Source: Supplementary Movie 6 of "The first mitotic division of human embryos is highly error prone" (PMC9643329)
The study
The authors film chromosomes in living, never-frozen human zygotes during the first embryonic divisions. They use embryos from an egg-share-to-research programme and deselected embryos, which are unsuitable for treatment because fertilisation was delayed or abnormal (pronuclear number other than two when checked).

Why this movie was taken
It is an individual example from the deselected group, embryo 3226(v), going through mitosis 1. The zona pellucida was removed and the embryo was kept in 2 µM SiR-DNA, a far-red DNA dye. It is a single widefield fluorescence panel in inverted grey, so darker means more signal; diffuse dark haze can be out-of-focus or background signal. Stacks of 60 planes, 1.5 µm apart, were taken every 10 or 15 min; which interval applies here is not stated, and the frames are probably projections. There are 30 frames. The clock (hours:min) reads 04:00 in the last frame; it is not readable in the first. No scale bar is visible; a human zygote is about 115 µm across.

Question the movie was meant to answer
How are the chromosomes arranged and moved during the first mitosis of this embryo?

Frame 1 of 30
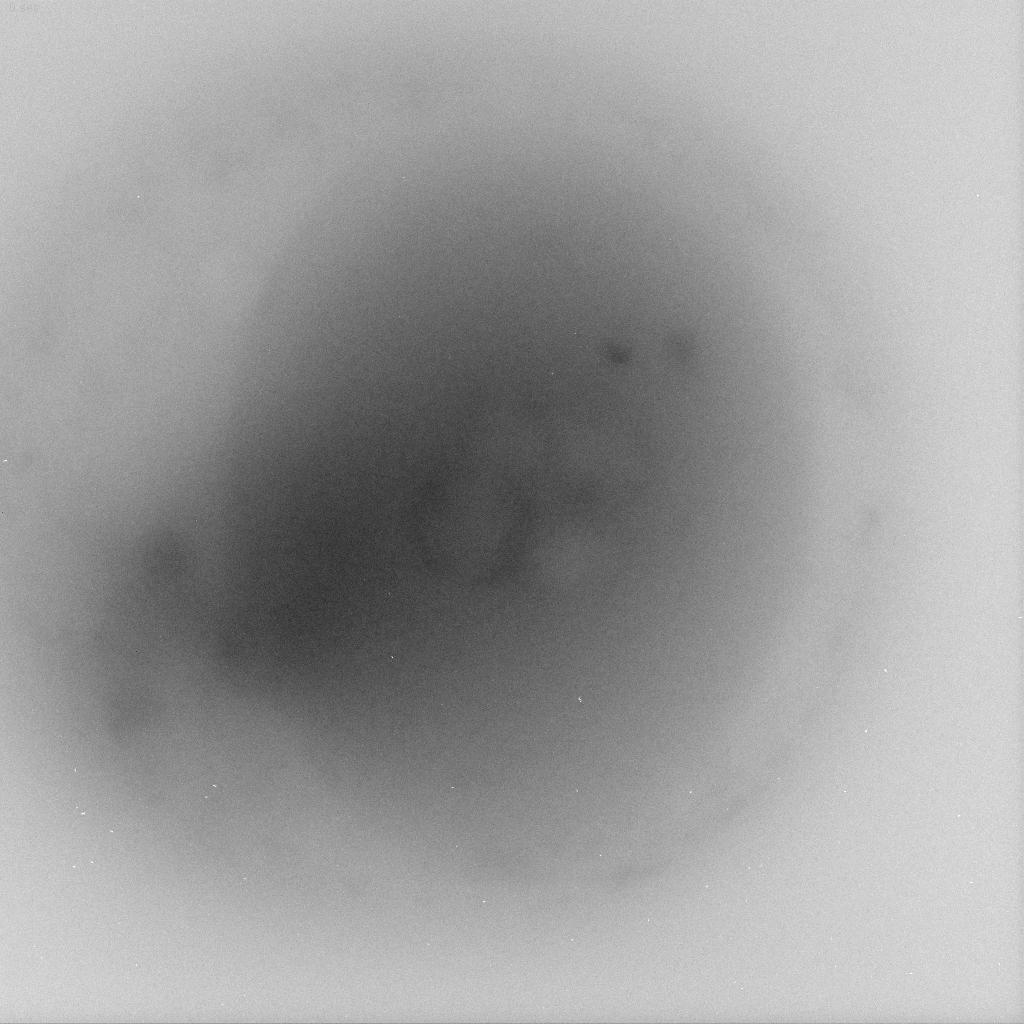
This is a human zygote before its first mitosis, and it probably holds its chromatin in several separate pronuclei. Near the cell centre, SiR-DNA faintly outlines about four pale rounded areas, the largest some 19 µm across with a nearly complete rim. Pronuclei that exclude unbound dye and carry chromatin at their periphery would look like this. More than two would fit an embryo deselected for abnormal fertilisation, but dye-excluding vacuoles or nuclear fragments could also be among them, since no envelope is labelled. No condensed chromosome mass or metaphase plate is visible.

In normal human zygotes, maternal and paternal pronuclei meet centrally and their chromatin often clusters at the interface. Their envelopes then break down, and spindle microtubules capture, congress and segregate the chromosomes. Poor pronuclear migration or interface clustering has been linked to lagging chromosomes (PMC11199590). Here the chromatin forms thin rims rather than one dense band, so gathering may start from a scattered state.

The rounded bodies beside the cell are probably polar bodies, left from meiosis. Two compact spots away from the centre could be stray DNA or dye-binding cytoplasmic material; whether they join the chromosomes should help decide. The broad cytoplasmic signal is mostly out-of-focus or unbound dye, so it should not be read as chromatin.

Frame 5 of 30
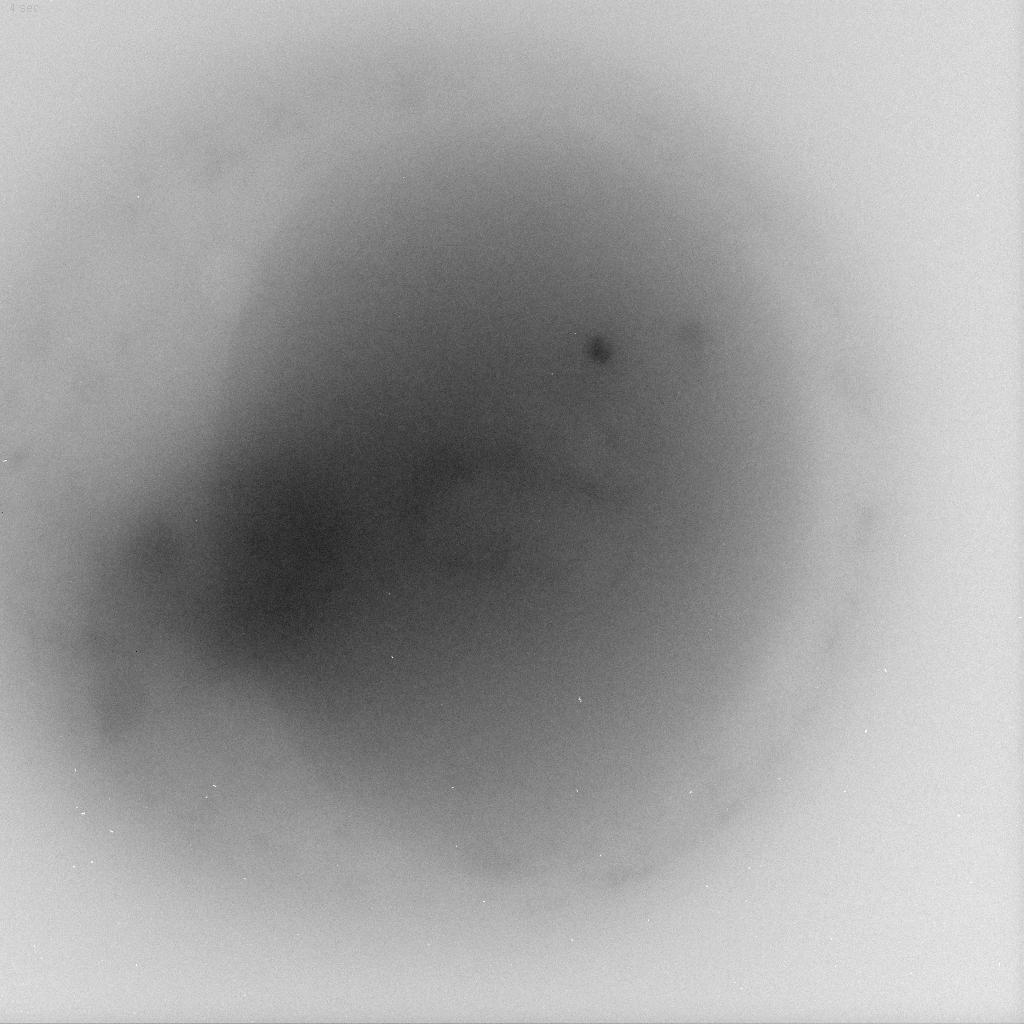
The zygote is still before chromosome gathering, and its probable pronuclei persist. About four pale areas remain distinguishable over this interval (40 or 60 min, depending on the sampling) while they shift by a few micrometres, and by the current frame two of them lie side by side between curved SiR-DNA bands. Pronuclei turning or sliding against each other would give this, with their chromatin still at the rims. No compact mass forms where they meet, so the interface clustering typical of many human zygotes is not seen. Vacuoles remain an alternative for some of the pale areas, because no envelope is labelled.

The more distinct compact spot stays well away from this region and its SiR-DNA signal slowly strengthens; the gap to the fainter one widens from about 11 to 17 µm. Neither joins the central chromatin, so their identity remains open.

The signal in the cytoplasm beside the putative polar bodies grows denser and more compact. This may be dye-binding organelles gathering as the cytoplasm reorganises, or out-of-focus material; its diffuse edge argues against calling it chromosomes.

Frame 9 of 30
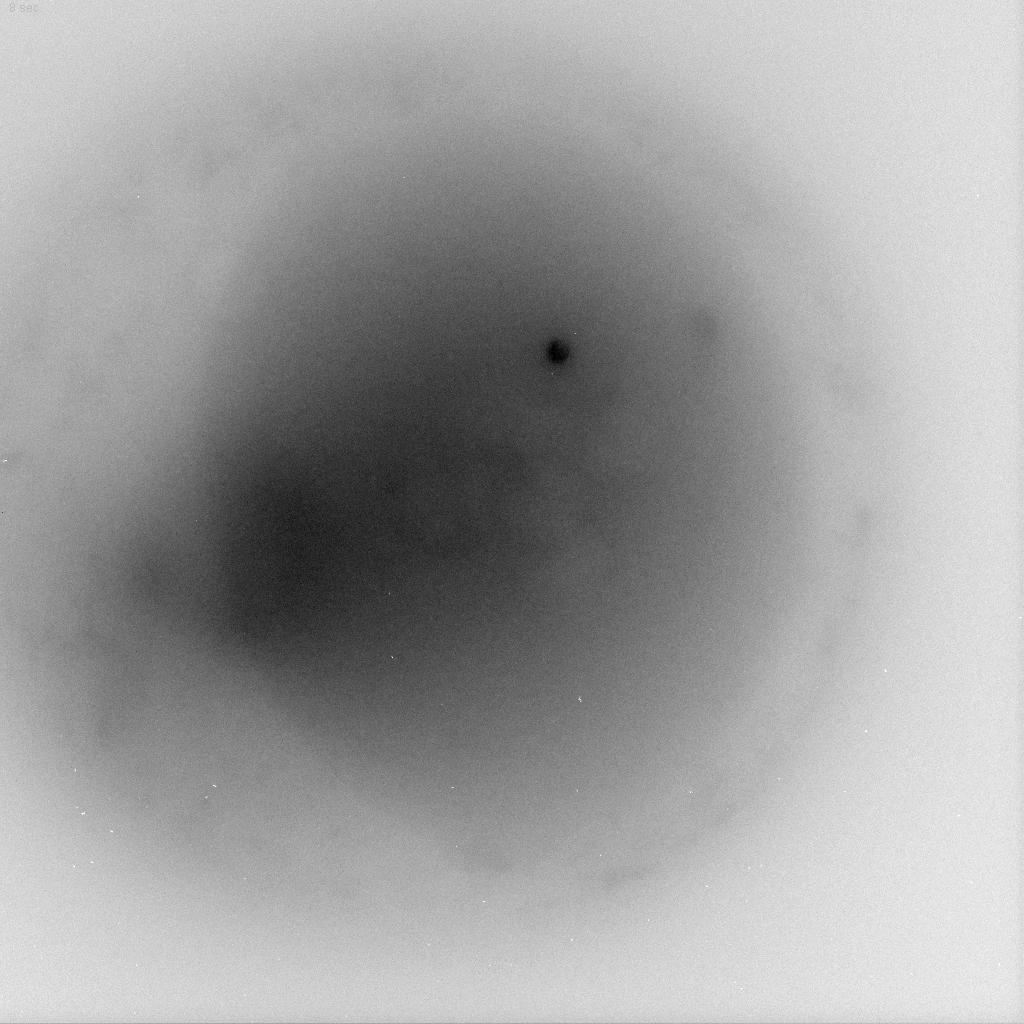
The zygote still shows no gathered chromosome mass, and its probable pronuclei stay separate. Four pale areas with SiR-DNA rims remain in the cell centre for most of the interval, the largest about 20 µm across, moving only a few micrometres. They are too large and too persistent to be passing vacuoles, which supports the reading of chromatin at the rims of several pronuclei. In the current frame they become more mottled; early condensation of the rim chromatin could do this, as could overlap or a focus change.

The more distinct compact spot continues to darken steadily as it drifts about 8 µm toward the cell's midline. This makes condensed DNA more likely than before, perhaps a chromatin clump, a sperm nucleus that never decondensed, or polar-body or sperm DNA overlying the cell. Slow dye uptake or movement into better focus could also darken it, so compaction is not shown. The fainter spot stays near the cortex, and the gap between the two widens to about 27 µm.

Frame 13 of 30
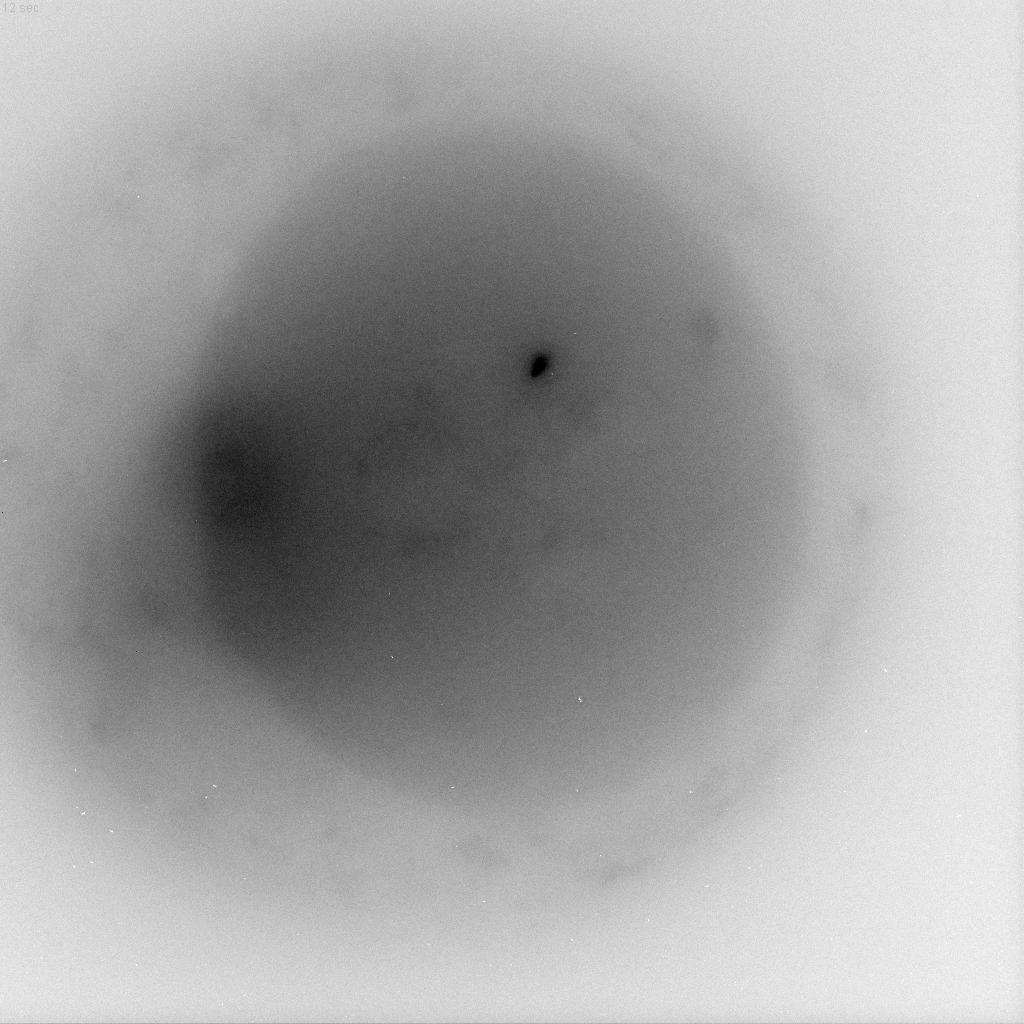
The zygote probably begins condensing its chromatin inside still separate pronuclei. The SiR-DNA rims break into dark granules, and the largest one, seen since the start, becomes a granular ring about 23–25 µm wide, slightly larger than before and of human pronuclear size. Small dark clumps also appear beside the other pale areas by the current frame. Prophase condensation against intact envelopes would look like this, although no envelope is labelled. No plate has formed.

The compact SiR-DNA body stays apart, drifts only about 3 µm and changes from nearly round to a tapered oval, about 5 by 3 µm. It has reached the darkest level the movie can show, so further darkening cannot be judged. Its size is close to a sperm head and small for a complete set of zygotic chromosomes. A sperm nucleus that failed to decondense would fit, as would a chromatin clump or a sperm lying over the cell; the elongation could also be the body turning.

Between frames 11 and 12 the diffuse mass near the putative polar bodies becomes more compact and shifts along the cortex, while the fainter spot stays put, arguing against whole-cell rotation. The cell edge also sharpens and the cytoplasmic haze begins to thin; no cleavage furrow is visible.

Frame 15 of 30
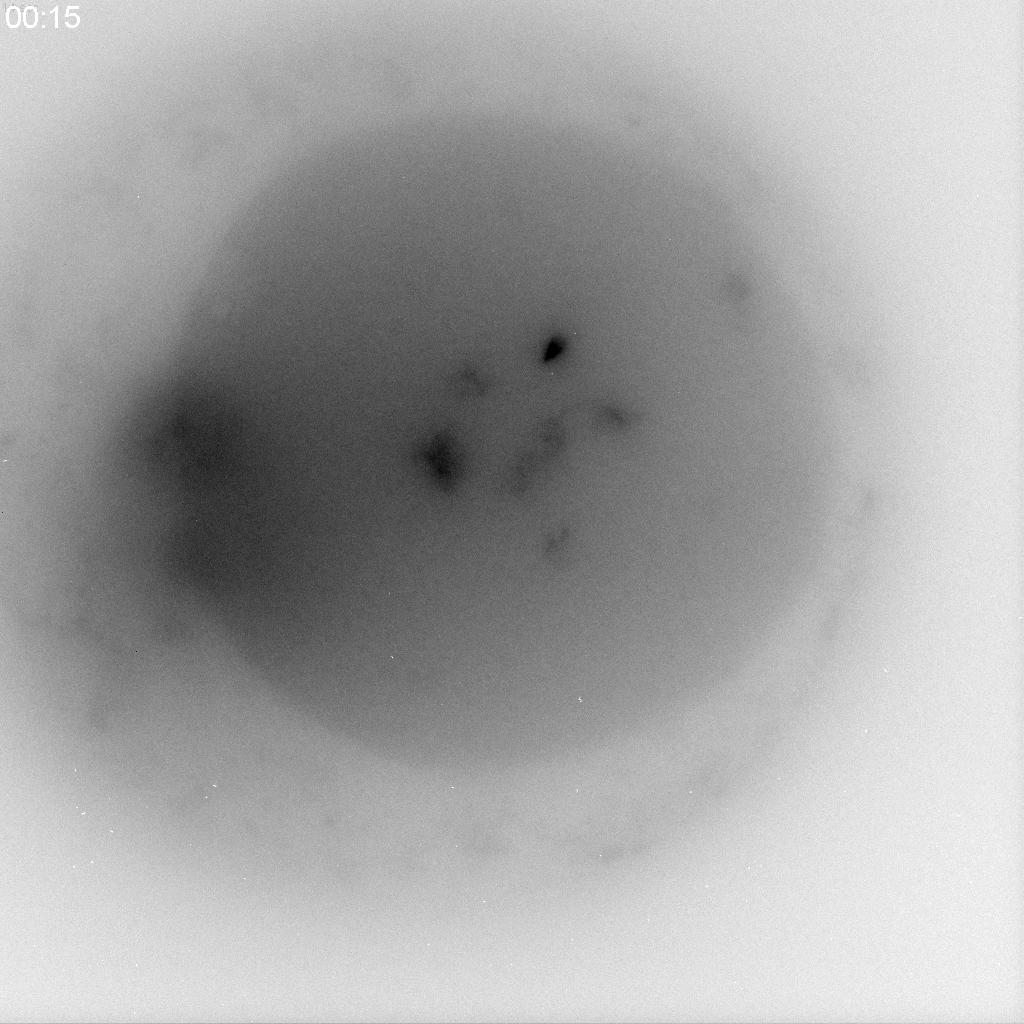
The zygote has entered mitosis: within one 15 min interval its chromatin condenses into several separate clusters, and the pronuclear rims vanish. The clock now reads 00:00 and then 00:15, so zero was probably set at nuclear envelope breakdown; the thinning of the cytoplasmic haze and sharpening of the cell edge also fit mitotic entry. The densest cluster, about 9 µm long, appears where the largest ring had been. Three fainter ones lie near the other pale areas, and an elongated one lies between them, all within about 30 µm. This supports the reading that each pronucleus compacted its own chromatin as its envelope dissolved; without clustering at a shared interface, the chromosomes start mitosis scattered. Micronuclei could account for the smaller ones.

Over the next 15 min the clusters become more irregular and the elongated one stretches until one end nearly meets a neighbour, as if spindle microtubules were beginning to pull on them, but no single mass forms. The compact body keeps its shape and stays apart, favouring an undecondensed sperm nucleus or a chromatin clump not captured by the spindle.

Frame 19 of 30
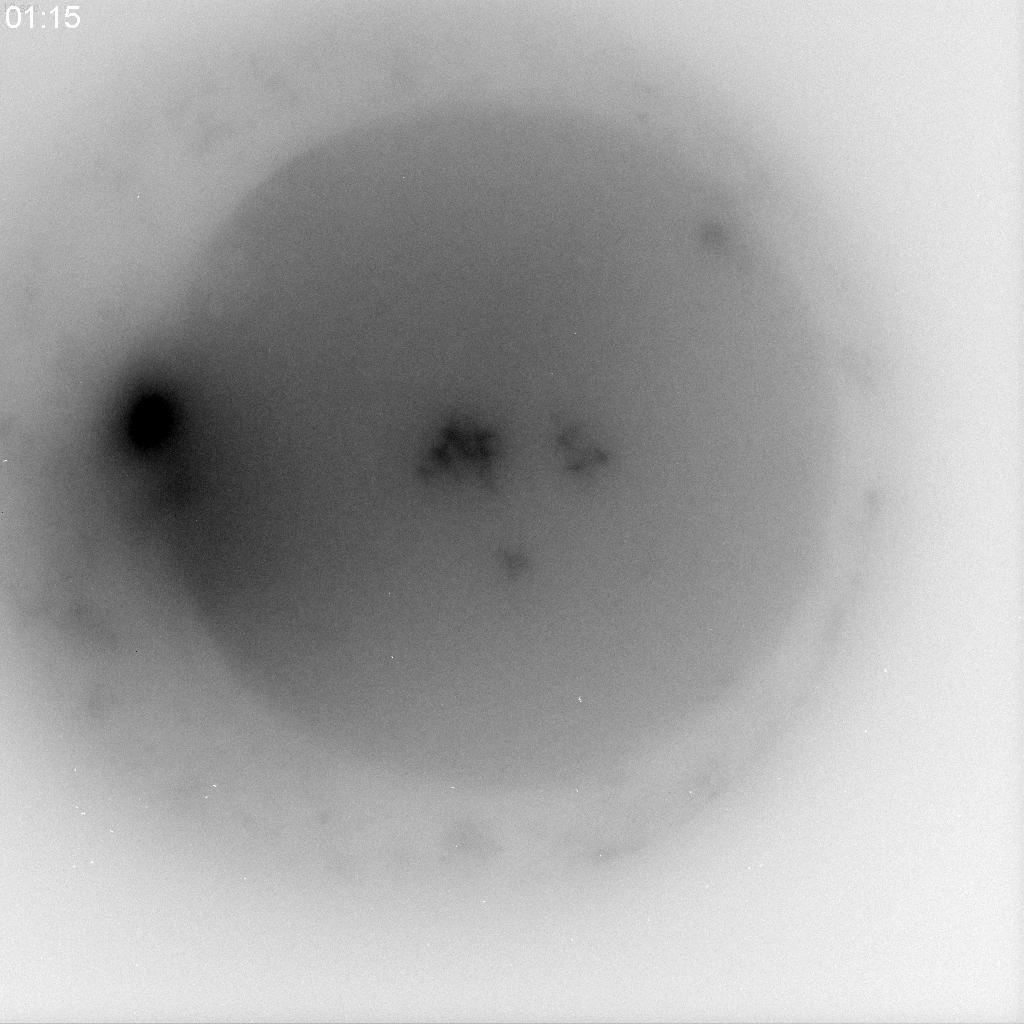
The zygote is gathering its chromosomes, but into separate groups rather than one plate. By 00:30 the elongated central cluster has parted, one piece joining the dense cluster and the other its fainter neighbour, as if two sets of microtubules competed for it. By 00:45 there are two irregular groups, about 21 µm apart, with a small third one similarly distant. Two spindles, or one spindle that has not united the genomes, could explain the separation, but microtubules are unlabelled. The pair formed mainly by merging of smaller clusters, not by splitting a plate, so it should not be read as anaphase.

The compact body blurs and fades between 00:30 and 01:00. Over the same time the fainter cortical spot travels about 11 µm, while the dense group moves only a few micrometres, so the zygote is probably turning and carrying the compact body out of focus. Decondensation is possible but less well supported, and its identity remains open.

The diffuse mass at the cortex meanwhile resolves into a dense body about 10 µm across. It is probably polar-body DNA brought into focus by the same turn, although more dye uptake by a degenerating polar body cannot be excluded.

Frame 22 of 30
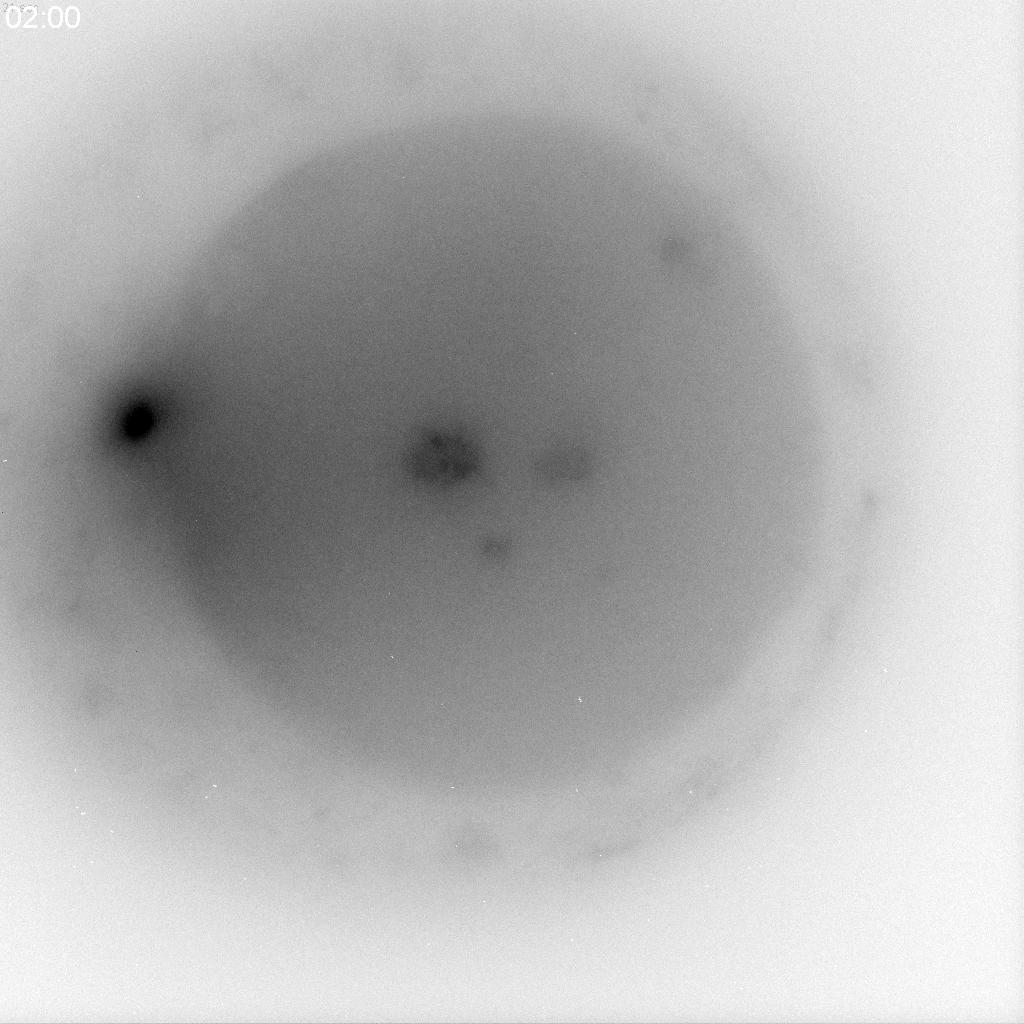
The zygote still keeps its chromosomes in three separate groups two hours after the clock's zero, with no common plate, anaphase or furrow. The two larger groups stay about 20 µm apart, so any spindle forces are reshaping groups locally rather than uniting them. The small third group comes about 4 µm closer to the densest one, but the cortical spot drifts about 8 µm over the same frames, so the zygote is still turning and part of this approach may be a change of view.

By 01:45 the densest group pulls in its ragged projections, and at 02:00 it is a rounded, clumpy patch about 12 µm across with little net loss of SiR-DNA signal. This favours chromosomes gathering locally, perhaps into a ring or plate seen obliquely, over decondensing into a nucleus. Its neighbour becomes smoother and steadily fainter, through turning out of focus or looser packing; mitotic exit there is only a possibility.

The putative polar-body DNA looks smaller at 02:00, while its surrounding haze weakens too, so this is more likely a brief focus or brightness change than compaction.

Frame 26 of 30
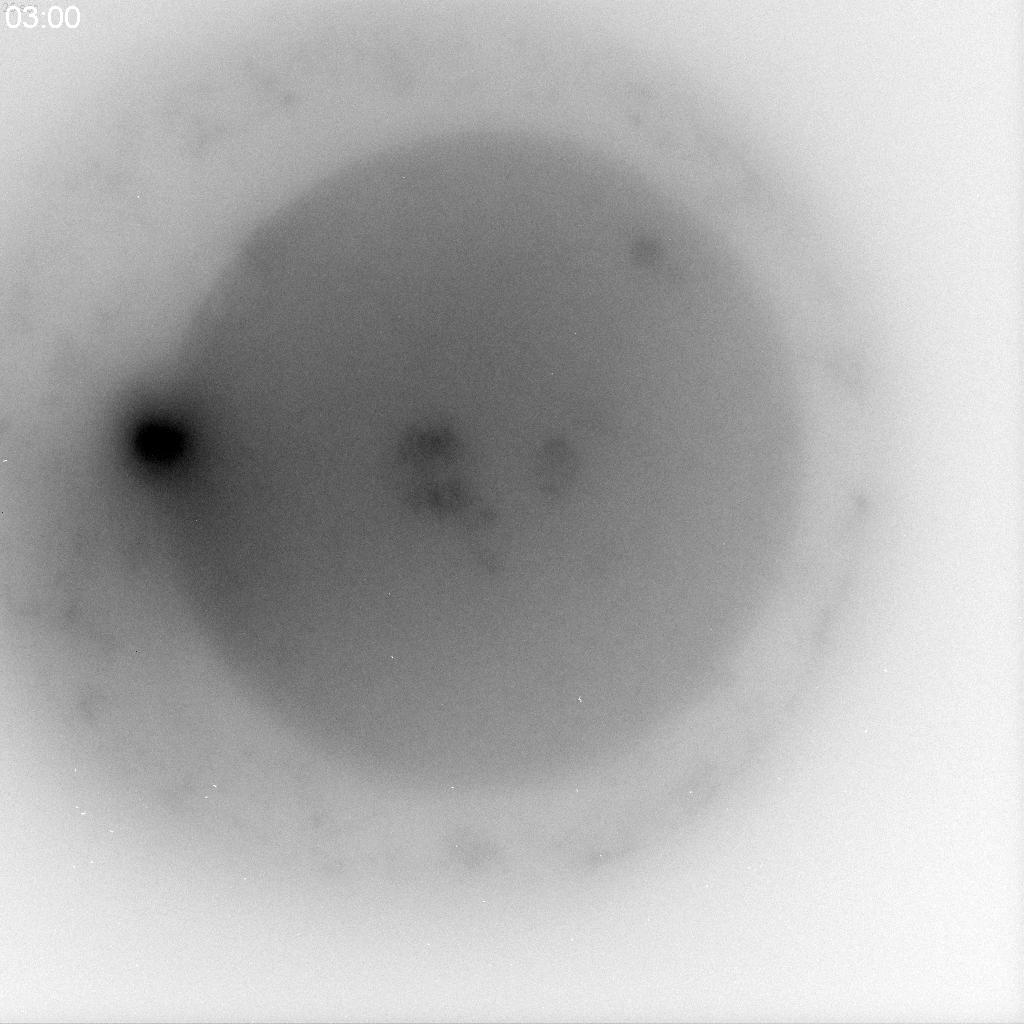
The zygote probably begins anaphase between 02:45 and 03:00, without having united its chromosomes. The densest group holds together until 02:45, then resolves into two similar SiR-DNA masses about 9 µm apart. Their separation runs across the line joining this group to its neighbour, as expected if kinetochore microtubules pull sister chromatids apart once cohesin is cleaved. A group breaking apart without sister separation remains possible.

The neighbouring group lengthens along nearly the same axis but does not clearly split. Two parallel spindles, or one broad spindle carrying separate genomes, could explain this. In discarded two-pronuclear human zygotes, broad first spindles that looked dual were seen with chromosomes that did not unify (PMC11199590). The small third group stretches toward the densest one by 02:45, and faint fragments now lie beside and beyond its nearer daughter mass: probably poorly aligned chromosomes, at risk of missegregation. No furrow is visible.

This split supports the view that the dense group had been gathering locally rather than leaving mitosis early. The polar-body signal regains its breadth within 15 min, arguing against progressive compaction.

